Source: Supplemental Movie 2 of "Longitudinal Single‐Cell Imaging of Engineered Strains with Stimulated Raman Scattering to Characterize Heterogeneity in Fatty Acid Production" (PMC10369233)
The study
The authors use stimulated Raman scattering (SRS), a label-free chemical imaging method, to measure free fatty acids in single living E. coli engineered to make them.

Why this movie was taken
To measure growth of individual cells over time, so that it could be paired with an SRS image of the same microcolony taken at the end (not part of this movie). The strain, AbTE*-FV50, expresses a mutant Acinetobacter baylyi acyl-ACP thioesterase that releases free fatty acids, plus fadR and vhb50, which increase production. Cells are on an agarose pad of M9 minimal medium with 2% glucose and the inducer IPTG (50 µM), at 31 °C. Single panel, phase contrast, 100× objective, no fluorescent marker; cells look dark on a grey background. One frame every 20 min; the printed clock (hours:minutes) runs from 00:00 to 16:40. No scale bar.

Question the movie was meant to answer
How does each cell in the microcolony grow and divide over time, and does growth differ between cells?

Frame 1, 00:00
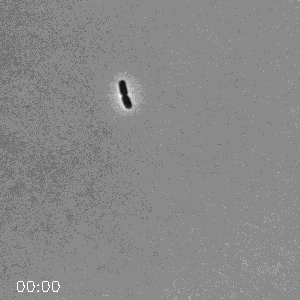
The founder of this microcolony is a single E. coli rod at the end of its division cycle, or two sisters that have just separated. The rod pinches sharply near its middle, and its two similar-length halves meet at a slight angle, as expected when the septum is closing or closed; phase contrast cannot show whether the cytoplasms are still joined.

E. coli elongates by inserting new peptidoglycan along its side walls, then an FtsZ-organised machinery builds a septum at midcell. Every lipid of the enlarging envelope draws on fatty acids made on acyl carrier protein. In this strain the thioesterase cuts some of those acyl chains loose as free fatty acid, FadR raises expression of fatty acid synthesis genes, and vhb50 (probably a Vitreoscilla haemoglobin variant) should help oxygen use. Production therefore competes with growth for carbon, reducing power and acyl chains, and free fatty acids can themselves stress membranes.

The pad supplies glucose and inducer, and no neighbours compete nearby, so early growth should be limited mainly by the cells' own physiology. Because all descendants will share one genome and nearly one environment, lineages that diverge in growth would point to differences in expression, metabolic burden or inherited state. Fatty acid itself is invisible here.

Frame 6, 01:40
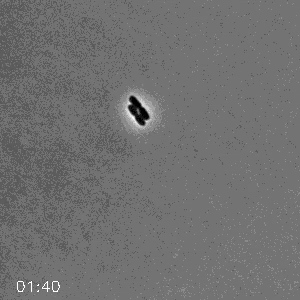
The founder's two sisters completed separation and have each run through most of a cycle of growth. They kinked further at their shared new poles by 00:20, and by 00:40 one had slipped alongside the other, so the envelopes were by then separate. Elongation against friction with the pad probably buckled the weak pole junction, and pad pressure or surface adhesion then favoured side-by-side packing.

The pair elongated steadily, and at 01:40 each rod is about 1.75 to 1.9 times its length as a half of the founder and pinched near its middle. That suggests a doubling time of very roughly 105 to 125 minutes, plausible for minimal medium at 31 °C with a production burden, although no non-producing control is shown. Both sisters constrict within the same 20-minute sampling step, as expected of cells sharing a birth time and similar inherited contents. One sister looks slightly shorter, too small a difference to call divergent growth. Whether these septa have closed remains unresolved.

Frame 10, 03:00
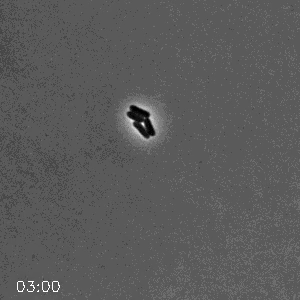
The microcolony now has four cells, because both sisters finished the septa that were forming at 01:40. By 02:00 each rod has kinked at its constriction, and by 02:20 the four cells are clearly distinct. The two daughters at one end pivot away from the other two, so the parallel pair becomes a bent group of two side-by-side pairs. Each sister therefore has one daughter in each pair, and contact no longer reports closest kinship. Growing cells pushing end to end, with the new-pole junctions acting as hinges, probably drove this turn.

The second cycle is mostly elongation. By 03:00 the cells are roughly 1.4 to 1.5 times their length as halves at 01:40, and none shows a clear constriction. That corresponds to a doubling time near 130 to 150 minutes, a little slower than in the first cycle. Accumulating production burden or pad conditions could explain such a change, but on cells this small the difference is close to the error of measurement. The four cells still grow similarly, with no clear laggard.

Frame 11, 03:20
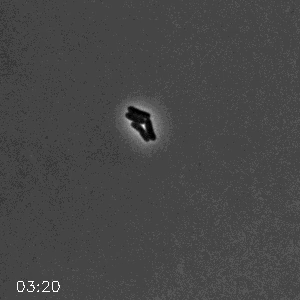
All four cells keep elongating without a completed division, so the second cycle is still mainly in its growth phase. Each rod gains roughly 10 to 18 percent in length over 20 minutes, as expected if side-wall synthesis continues all along the cylinder. That corresponds to a doubling time of very roughly 85 to 145 minutes, so a single 20-minute step cannot show whether growth has changed.

The outer cell of the pair nearer the gap has a faint waist near its middle, possibly an early constriction, though a slight bend would look similar. The other three show no convincing septum. If the waist deepens, this cell would be the first to lose step with its relatives.

Growth pushes the two pairs' outer poles farther apart. The lower pair stays touching at its outer poles but splayed at the inner ends, probably because those ends are propped against the upper pair, which keeps the gap open.

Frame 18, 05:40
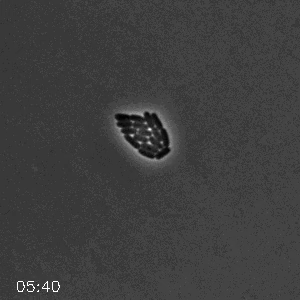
The microcolony completes its second round of division and is well into the third, going from four cells to roughly 14 to 16, though boundaries in the packed interior are hard to count. The outer cell of the lower pair breaks step first: it folds at midcell by 03:40. The upper pair pinches at midcell by 04:00, the other lower cell folds by 04:20, and all eight daughters are clear by then. The spread is therefore only about two sampling steps, probably ordinary variation in birth size or growth, although mechanical load may simply have exposed the first septum earlier.

Colony area rises nearly 3-fold in 140 minutes, and the summed length of the rods probably somewhat less, because gaps enter the area. The doubling time is near 90 to 105 minutes, faster than the roughly 120 to 130 minutes averaged over the first 200 minutes. Fatty acid production is not visibly slowing growth yet; the cells may instead have been recovering from transfer to the pad, but this is a guess.

Folding at new poles lets daughters swing against older cells, so the branched group closes by 05:00 into a compact raft of largely aligned rods. Small gaps remain where poles meet, and the cells still appear to form one layer.

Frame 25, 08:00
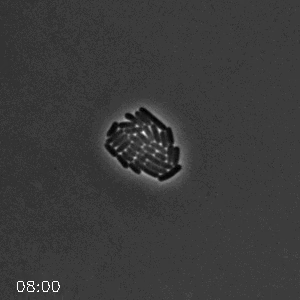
The microcolony completes roughly one more doubling, reaching about 32 to 38 cells. Its area grows about 2.2-fold in 140 minutes, a doubling time near 120 to 135 minutes. That is slower than in the interval before, but gaps that closed as the raft formed may have distorted the comparison, so a production cost is not demonstrated.

One cell now looks like a laggard: the rod lying across the lower tip lengthens only about 1.5-fold and shows no completed division, while relatives along the neighbouring edge divide. It has free pad beside it, so crowding is an unlikely cause. Inherited state or expression burden could explain it. A rod along the upper edge behaves differently: it lengthens about 1.8-fold, nearly in step with the colony, yet also shows no resolved division, so elongation and septation are not failing together in every cell.

Daughters keep buckling outward at new poles. Lower-edge cells fold by 06:40, and a rod at the opposite end from the laggard swings nearly upright by 08:00. Such turning breaks the aligned raft into patches and rounds the colony. Interior cells look paler than edge cells, probably a phase-contrast effect rather than a difference in content.

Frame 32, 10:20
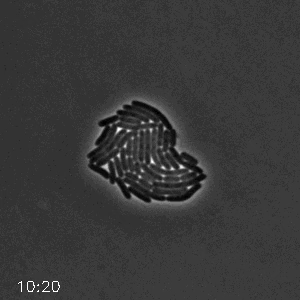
The microcolony keeps growing as a single layer, with area increasing roughly 2.1-fold in 140 minutes, a doubling time near 130 minutes. Growth is thus about as fast as in the previous interval and still slower than the 90 to 105 minutes before 05:40. Production burden, crowding or pad conditions could each hold it there; without a non-producing control, the movie cannot choose.

The laggard remains slow: the rod across the lower tip lengthens only about 1.5-fold and, despite a slight bend by 10:20, shows no resolved division. Because elongation itself lags, a septation fault alone would not explain it. It is not alone. The long rod arching along the upper edge also lengthens about 1.5-fold without a visible septum, so two outer cells are now roughly two to three times the length of most neighbours.

Growth forces now reshape the colony. Central rods swing into an upright, parallel patch, while rods near the lower tip align in arcs and some bend. From 09:40 the edge between these domains folds into a deepening notch, probably because they expand in different directions and the end-to-end cells joining them buckle inward.

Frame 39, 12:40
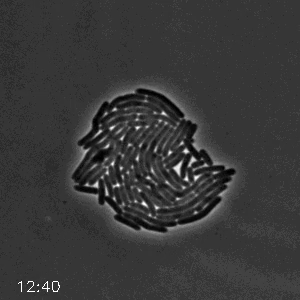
The microcolony slows a little further and, for the first time, probably begins to leave its single layer. Area grows just under 2-fold in 140 minutes, a doubling time near 145 minutes. The cause of the slowing remains open.

From 11:20 a dark patch appears among packed rods near one flank, then enlarges and persists. Cells there are probably sliding over or under one another, because overlap lengthens the optical path. In other E. coli microcolonies under agarose, compression built by growth against pad friction pushes the first cells out of plane near the colony centre (PMC4208374). This patch lies well out toward the edge, so a local irregularity or a dense, dying cell is also possible.

The notch first opens gaps between rods, then short rods turn across it and cells bridge its mouth, enclosing a pocket of bare pad by 12:00. Meanwhile the aligned central domain tilts and bends into curved files.

The rod across the lower tip lengthens only about 1.3-fold and the long upper-edge rod about 1.1-fold, neither with a resolved division. Both have free pad beside them, so their slowing is not simply crowding; each has become an undivided rod about twice as long as most edge cells.

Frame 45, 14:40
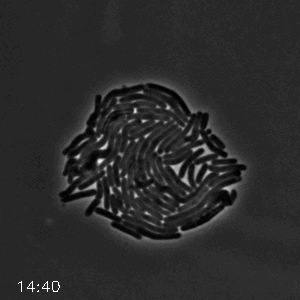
The microcolony probably now puts part of its growth into a second layer, so its footprint no longer reports biomass reliably. Area grows only about 1.3-fold in 120 minutes, equivalent to doubling in roughly 300 minutes, and expansion is slower in the second hour than in the first. Visible rods around the notch still elongate, but single-layer rods elsewhere have stopped: the long rod along the upper edge gains almost nothing, and the rod across the lower tip stays the same length until about 14:20, without a resolved division, before its inner side becomes blurred by dark material. Some of the slowing is therefore real, although overlap hides its size.

Dark, irregular patches spread from the original flank. Patches sharpen in the central files from 13:20, a dense cluster forms by 13:40 to 14:00 near the right-hand tip, where rods turn sharply, and another patch appears toward the upper flank by 14:20. Multiple persistent sites favour overlap over a single dying cell, with compression and buckling the likely cause.

Cells at the notch's mouth move outward and short rods inside lengthen, making the notch shallower while its pocket stays open. A round body about one cell width across sits free beside the notch's upper edge from 13:00 and does not grow. It could be a minicell pinched off near a pole, or a fragment of a dead cell.

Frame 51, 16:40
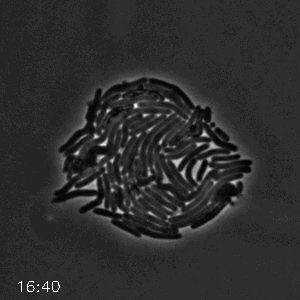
The microcolony's expansion nearly stalls, and at least part of this is genuine slowing of cell growth. Its footprint grows only about 1.08-fold in 120 minutes, and even rods clearly in one layer elongate little. Beside the bare pocket, one short rod hardly lengthens while a curved neighbour extends about 1.3-fold. Along the outer edge, some rods look static, including the long undivided rod on the upper arc, while one near the lower flank lengthens roughly 1.3-fold. Crowding alone therefore cannot explain the differences. Depletion or drying of the pad, waste, or production burden are all possible causes.

Some growth probably still goes out of plane. From 15:40, dark-rimmed, irregular outlines appear in the upper arc of rods, and a compact round body forms inside the upper notch edge, apart from the small free one already there. The cluster near the right-hand tip remains dense, with specks beside it by 16:20. Overlap or an upended rod fits these features, but damaged or lysing cells are now a serious alternative. Free fatty acid production lowers membrane integrity and viability in other E. coli strains (PMC3549993), but phase contrast cannot show that it does so here.

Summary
Each *E. coli* rod lengthens by building side wall, then divides at midcell, while the engineered thioesterase diverts some acyl chains from envelope lipid to free fatty acid, which is invisible here. The constricted founder yields two sisters that slide side by side by 00:40, four distinct cells by 02:20 and eight by 04:20. About 14 to 16 cells are present at 05:40 and 32 to 38 at 08:00. Doubling time averages roughly 120 to 130 minutes over the first 200 minutes, shortens to 90 to 105 minutes by 05:40, then lengthens to about 130 minutes until 10:20 and 145 by 12:40.

Daughters fold at their new poles, and growth against neighbours and pad turns the aligned raft into curved domains. A notch deepens from 09:40 and encloses bare pad by 12:00. From 11:20, dark patches suggest that cells are overlapping. Footprint expansion falls to about 1.3-fold between 12:40 and 14:40, then under 1.1-fold by 16:40. Out-of-plane growth hides part of the biomass, but single-layer rods also slow. Two companion microcolonies of the same strain slow over similar hours, one of them while mostly in a single layer, so overlap is not the whole explanation. Some late dense bodies may be damaged cells.

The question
The movie answers this partly. Until about 05:40, cells elongate and divide almost in step, with modest timing differences: both sisters constrict by 01:40, and the four second-cycle cells fold or pinch between 03:40 and 04:20. Growth then appears to differ. The rod across the lower tip lengthens slowly, about 3-fold between 05:40 and 12:40, without a resolved division, then stops. A rod along the upper edge keeps nearer the colony's pace until 08:00, but also never visibly divides and stops at a similar length by about 12:40. Between 14:40 and 16:40, some edge and pocket rods stall while others extend. Packed boundaries, 20-minute sampling and late overlap prevent full lineage tracking by eye. The movie cannot link growth to fatty acid content, or slowing to production.

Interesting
1. Many rods look longer at 12:40 and 16:40 than at 08:00, and two edge rods become undivided rods about twice as long as most edge cells. Rods also grow long in the looser companion microcolony, where their ends are easier to see. Division may be lagging behind elongation, perhaps through envelope stress or altered lipid supply. Confidence is moderate that cells lengthen and low for the cause, because some septa may still be unresolved. A membrane dye and FtsZ reporter, compared with a catalytically dead thioesterase, would test this.

2. Some rods beside free pad barely grow late on while neighbours extend. This could reflect uneven production burden, inherited state or damage. I am fairly confident of the differences, but not of their cause. Lineage tracking at 5-minute intervals, with a thioesterase fusion reporter and the final SRS image, could separate these.

3. Persistent dark patches, round bodies and specks appear late. Overlap is likely for the early patches, although the first lies toward the edge rather than near the centre, where compression usually drives *E. coli* out of plane (PMC4208374). The small free body could be a minicell; the later one and the specks could be an upended or lysing cell. Confidence is moderate for overlap and low for lysis. Three-dimensional imaging with propidium iodide, in producing and non-producing strains, would distinguish compression from fatty acid toxicity.

